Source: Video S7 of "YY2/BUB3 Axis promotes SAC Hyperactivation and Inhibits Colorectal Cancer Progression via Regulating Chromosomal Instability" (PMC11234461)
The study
The authors alter the transcription factor YY2 and the spindle assembly checkpoint component BUB3 in HCT116 human colorectal cancer cells, a near-diploid line, and test effects on mitosis, chromosomal stability and cell survival.

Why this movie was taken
It is the rescue condition of a mitotic-timing experiment. The cells are HCT116 with YY2 knocked out by CRISPR/Cas9 and transfected to overexpress BUB3; wild-type and knockout cells were filmed separately. By the methods, nuclei are stained live with the DNA dye Hoechst 33342; the signal is shown here in green, presumably a display colour. Single panel, widefield fluorescence, close-up view. Images were taken every 5 min; the printed clock runs from 00:00 to 01:20, read as hours:minutes (unit not stated). Playback is one frame per 200 ms, so some video frames may be repeats. No scale bar is visible.

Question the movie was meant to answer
How does the stained DNA of a cell change during mitosis in this condition, and how long does it take?

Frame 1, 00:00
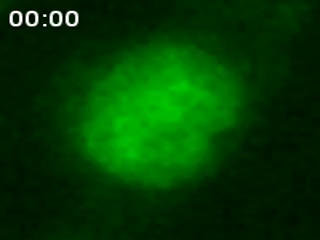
This colorectal cancer cell lacks the transcription factor YY2 and has been given extra BUB3, so the experiment asks whether restoring a checkpoint part resets the pace of mitosis; the rescue design implies that BUB3 acts downstream of YY2. From other work, BUB3 docks on phosphorylated KNL1 at kinetochores not yet held by microtubules, bringing in BUB1 and BUBR1. The mitotic checkpoint complex that forms, which contains BUB3, BUBR1, MAD2 and CDC20, restrains APC/C, so securin and cyclin B persist and sister chromatids stay joined. Once every kinetochore is attached, APC/C triggers anaphase. A weak checkpoint lets cells divide early and missegregate chromosomes; an overactive one stalls them. Hoechst reports only DNA, so checkpoint activity must be inferred from how long the chromosomes take to condense, align and separate.

At present the cell has not visibly entered prometaphase. Its chromatin still fills a broad, oval nucleus with one shallow indentation, and no separate chromosomes or metaphase plate can be seen. The DNA is mottled, with denser patches around dimmer areas that are probably nucleoli. This fits G2, or perhaps early prophase with condensation just starting; widefield blur prevents a firm choice, and the nuclear envelope is unlabelled.

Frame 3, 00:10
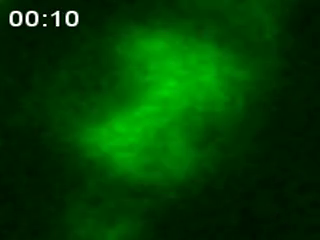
The cell has most likely entered prometaphase: within 10 minutes its smooth oval nucleus has become an irregular, roughly S-shaped DNA mass with a denser oblique band and looser arms. So abrupt a loss of nuclear outline suggests that the envelope has broken down and that spindle microtubules are now moving the chromosomes, although neither is labelled. The Hoechst signal is no stronger than before, so the DNA has been rearranged without yet packing tightly, and a nucleus deformed in late prophase cannot be excluded. A change this soon makes prophase likelier than G2 for the first frame.

DNA has cleared from two bays on opposite sides of the band, the lower one where the earlier indentation lay. The bays could mark spindle poles with chromosomes gathering between them, or simply places that chromosomes have left; DNA alone cannot tell these apart.

The band is not yet a metaphase plate, because much DNA still lies in the arms. From other work, unattached kinetochores at this stage recruit BUB3 and keep APC/C restrained (PMC9147866). Individual chromosomes remain blurred, so attachment cannot be judged here.

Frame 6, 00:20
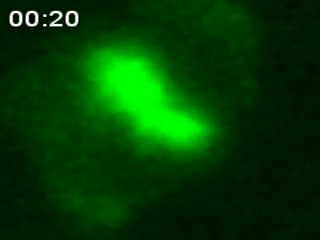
The chromosomes have congressed into a compact bar, so the cell has reached late prometaphase or early metaphase within about 20 minutes of having an intact-looking nucleus. Condensation and gathering together probably explain the much stronger Hoechst signal, though mitotic rounding could also bring the DNA into better focus, and saturation hides the bar's interior. The loose arms are gone, which suggests that motors and microtubules have drawn most chromosomes to the spindle equator, seen here roughly edge-on.

The bar lies nearly at right angles to the earlier band, with its ends toward the former bays. A plate forms across the line joining the poles, so those bays probably did not mark the poles, unless the spindle or cell turned by about 90 degrees.

The plate is still bent and thicker at one end, with faint DNA along one flank, so some chromosomes may be unaligned. Sister chromatids have not visibly separated, consistent with APC/C still being restrained, but this frame cannot show whether extra BUB3 is responsible.

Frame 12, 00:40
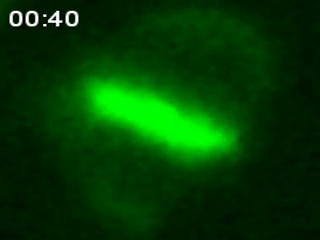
The cell has completed alignment and holds a metaphase plate. Most of the change came in the first ten minutes: by 00:30 the bent bar had straightened into a longer plate, still thicker at one end and with a small shoulder of DNA on one flank. By 00:40 the plate is nearly even in thickness, about 15% longer than at 00:20, and the shoulder has gone. Opposing microtubule pulls on paired sister kinetochores, together with chromosome-arm motors, probably brought the last chromosomes to the equator, though blur could hide one just off the plate.

The plate also turned by roughly 20 degrees, about 16 of them by 00:30. The faint cytoplasmic haze beyond its two faces turned the same way, but only by about 5 to 10 degrees. The spindle may therefore have rotated within the cell, perhaps pulled by cortical dynein on astral microtubules, while chromosomes joining unevenly also changed the bar's apparent angle.

No gap divides the plate, so sister chromatids have not visibly separated 30 to 40 minutes after the nucleus lost its outline. APC/C is therefore probably still restrained, or only recently released. That delay fits a working checkpoint, but this cell alone cannot show whether extra BUB3 lengthened it.

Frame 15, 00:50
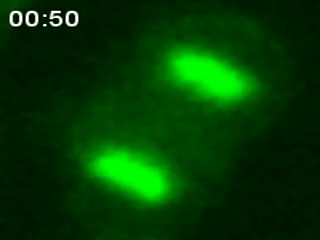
The cell has gone through anaphase: the single plate has become two parallel DNA sets, lying on opposite sides of its former position and separated by most of the old plate's length. From other work, once the last kinetochores attach, the BUB3-containing inhibitor stops being made and is taken apart. APC/C-CDC20 then marks securin and cyclin B for destruction, and freed separase cuts the cohesin joining sisters. Shortening kinetochore microtubules probably pulled the sisters poleward while the spindle elongated, and each set is now much shorter than the plate, as expected when chromosomes converge near a pole.

The sets look similar in size, with no obvious lagging chromosome or DNA bridge between them, so segregation was not grossly wrong. Blur and saturation could still hide a single missegregated chromosome.

Sisters separated between 00:40 and 00:50, about 30 to 50 minutes after the nucleus lost its outline. No furrow can be identified in the faint cytoplasmic haze, so late anaphase is the safest reading.

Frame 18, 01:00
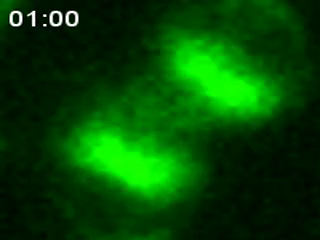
The cell is probably passing into telophase, with chromatin starting to loosen and the cell pinching between its two DNA sets. The sets have barely changed their spacing since 00:50, so the main anaphase separation was probably finished by then. From other work, falling CDK1 activity and phosphatases such as PP2A-B55 now let chromatin loosen while nuclear envelope reforms around it.

The sets look larger and more ragged, but the whole picture, including the cytoplasm and a neighbouring cell, has become almost twice as bright, which by itself enlarges their blurred edges. Better evidence for loosening is that the dense cores have grown far less than such brightening would predict, so the DNA is less concentrated than at 00:50. A focus shift could do the same, and the envelope is unlabelled.

The faint cytoplasmic haze now narrows between the sets to roughly two thirds of its earlier width, with a dark recess cutting in on one side. This is probably a cleavage furrow, where RhoA-driven actomyosin constricts, though haze alone cannot show whether cytokinesis is complete. The line joining the sets has turned by about 10 degrees; one set turned with it but its sister did not, so the sets are already slightly out of parallel.

No distinct DNA bridge or stray chromosome is visible, so segregation still looks balanced at this resolution.

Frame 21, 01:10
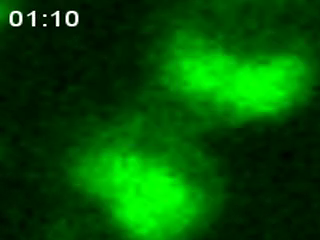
The daughter cells are now in telophase and rebuilding their nuclei: each compact DNA bar has swollen into a broader, two-lobed mass with a mottled interior. This strengthens the decondensation reading. From other work, nuclear import resumes once the new envelope seals, and incoming proteins help the chromatin expand, though the envelope itself is unlabelled.

The upper daughter's DNA has a notch facing away from its sister, and the lower one a shallower hollow on its outer side. Nuclei often re-form bent around the old spindle pole, so centrosomes may sit there. Uneven chromosome clustering could also make lobes, but no separate micronucleus is visible.

The cleavage furrow has probably deepened, because the haze joining the daughters has shrunk to a waist about a third narrower than at 01:00. After ten minutes with little change, the centres of the DNA sets are also nearly a quarter farther apart. The sets have rotated in opposite directions and now lie almost 30 degrees out of parallel, so the daughters are probably spreading independently as the spindle comes apart. Haze still links them, so abscission cannot be judged.

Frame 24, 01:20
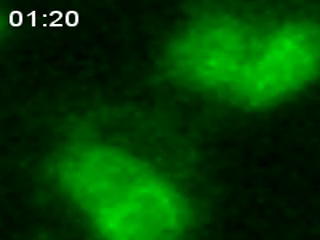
The daughters have largely rebuilt interphase-like nuclei, so this is late telophase or early G1. Their chromatin is spread over larger areas, with mottled texture replacing the dense cores, and each nucleus now covers at least half the area of the mother nucleus at 00:00. It also looks much dimmer, as expected of the same DNA in a larger volume, but a neighbouring cell and the cytoplasm dimmed too, so brightness alone is not evidence of decondensation.

The visible part of the lower nucleus has a smoother outline, although its outer end lies beyond the field, so whether its hollow filled cannot be judged. A brighter arc inside it borders a dimmer patch, perhaps a re-forming nucleolus or a remnant of chromosomes ringed around the pole. The upper nucleus keeps an outer notch, which fits a centrosome indentation but could also be uneven lobing.

The nuclei are at least a quarter farther apart than at 01:10, so the daughters are probably spreading away from each other. The weaker haze between them may only reflect the overall dimming, so abscission remains unproven.

Nuclear loss to reassembly took roughly 60–80 minutes. No obvious micronucleus or DNA bridge is seen; a faint wisp beside the upper nucleus is too dim to classify. The cell can therefore satisfy and exit the checkpoint with extra BUB3, but one cell cannot establish rescue.

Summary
The cell divides its genome by condensing its chromosomes, attaching them to a spindle and holding sister chromatids together until alignment is adequate. From other work, BUB3 helps unattached kinetochores restrain APC/C; once that restraint lifts, securin and cyclin B are destroyed, the sisters part and the cell exits mitosis (PMC9147866). Hoechst shows only the DNA side of this.

At 00:00 the chromatin filled an oval nucleus. By 00:10 that outline was gone, so the envelope had probably broken down. The chromosomes gathered into a bent, uneven bar by 00:20, straightened by 00:30 and formed an even metaphase plate by 00:40. By 00:50 the sisters had separated into two similar sets. At 01:00 the sets were probably loosening and a likely furrow had appeared, fitting telophase. By 01:10 the furrow was narrower and the sets were swelling into lobed nuclei, and by 01:20 the chromatin was spread and mottled, close to interphase. From 01:10 the daughters also moved farther apart, probably as they spread.

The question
The movie answers the question clearly for the order of events, but only partly for timing. DNA goes from diffuse nucleus (00:00) to bar (00:20), straight plate (00:30–00:40), two sets (00:50), loosening sets (01:00) and re-forming nuclei (01:10–01:20). Reading the clock as hours:minutes, loss of the nuclear outline to sister separation took about 30–50 minutes, and to largely rebuilt nuclei 60–80. The movie holds only nine different images, 10 minutes apart, so no event is timed more closely.

In the paper's other movies, the wild-type cell holds a bar or plate from 00:15 to 00:45 and has separated its sisters by 00:50. The YY2-knockout cell has a bar at 00:20 and two sets by 00:30. The rescue cell's bar or plate lasts from 00:20 to at least 00:40, closer to wild type, as rescue would predict. A cell with extra BUB3 and intact YY2 separates its sisters later, between 01:10 and 01:20 on its clock. These are single cells and the clocks start at different stages, so the comparison does not establish rescue. Strong blue light prolongs mitosis in RPE1 cells (PMC10620154); whether exciting Hoechst did so here is unknown.

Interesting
First, the plate straightened and made most of its 20-degree turn between 00:20 and 00:30, yet the sisters separated only after 00:40. Late-attaching chromosomes, such as those in the small shoulder still present at 00:30, may have set the time to anaphase. I am confident of the shape change, less so of the cause. Labelled kinetochores, MAD2 and tubulin, filmed every minute, would test whether MAD2 persists on the last chromosomes to align.

Second, the two daughter nuclei re-formed with different shapes at 01:10, the upper with a clear outer notch and the lower with a shallower hollow. This could reflect different centrosome positions, or just viewing angle, and the lower nucleus then partly leaves the field. Confidence is low; centrin and lamin labels imaged in three dimensions would separate these.

Third, the indentation at 00:00 preceded the loss of the nuclear outline there. It might be a centrosome pressing on the envelope before breakdown, but the later bar orientation makes its link to a pole doubtful. Confidence is low; centrin and lamin imaging, with and without dynein inhibition, would test it.

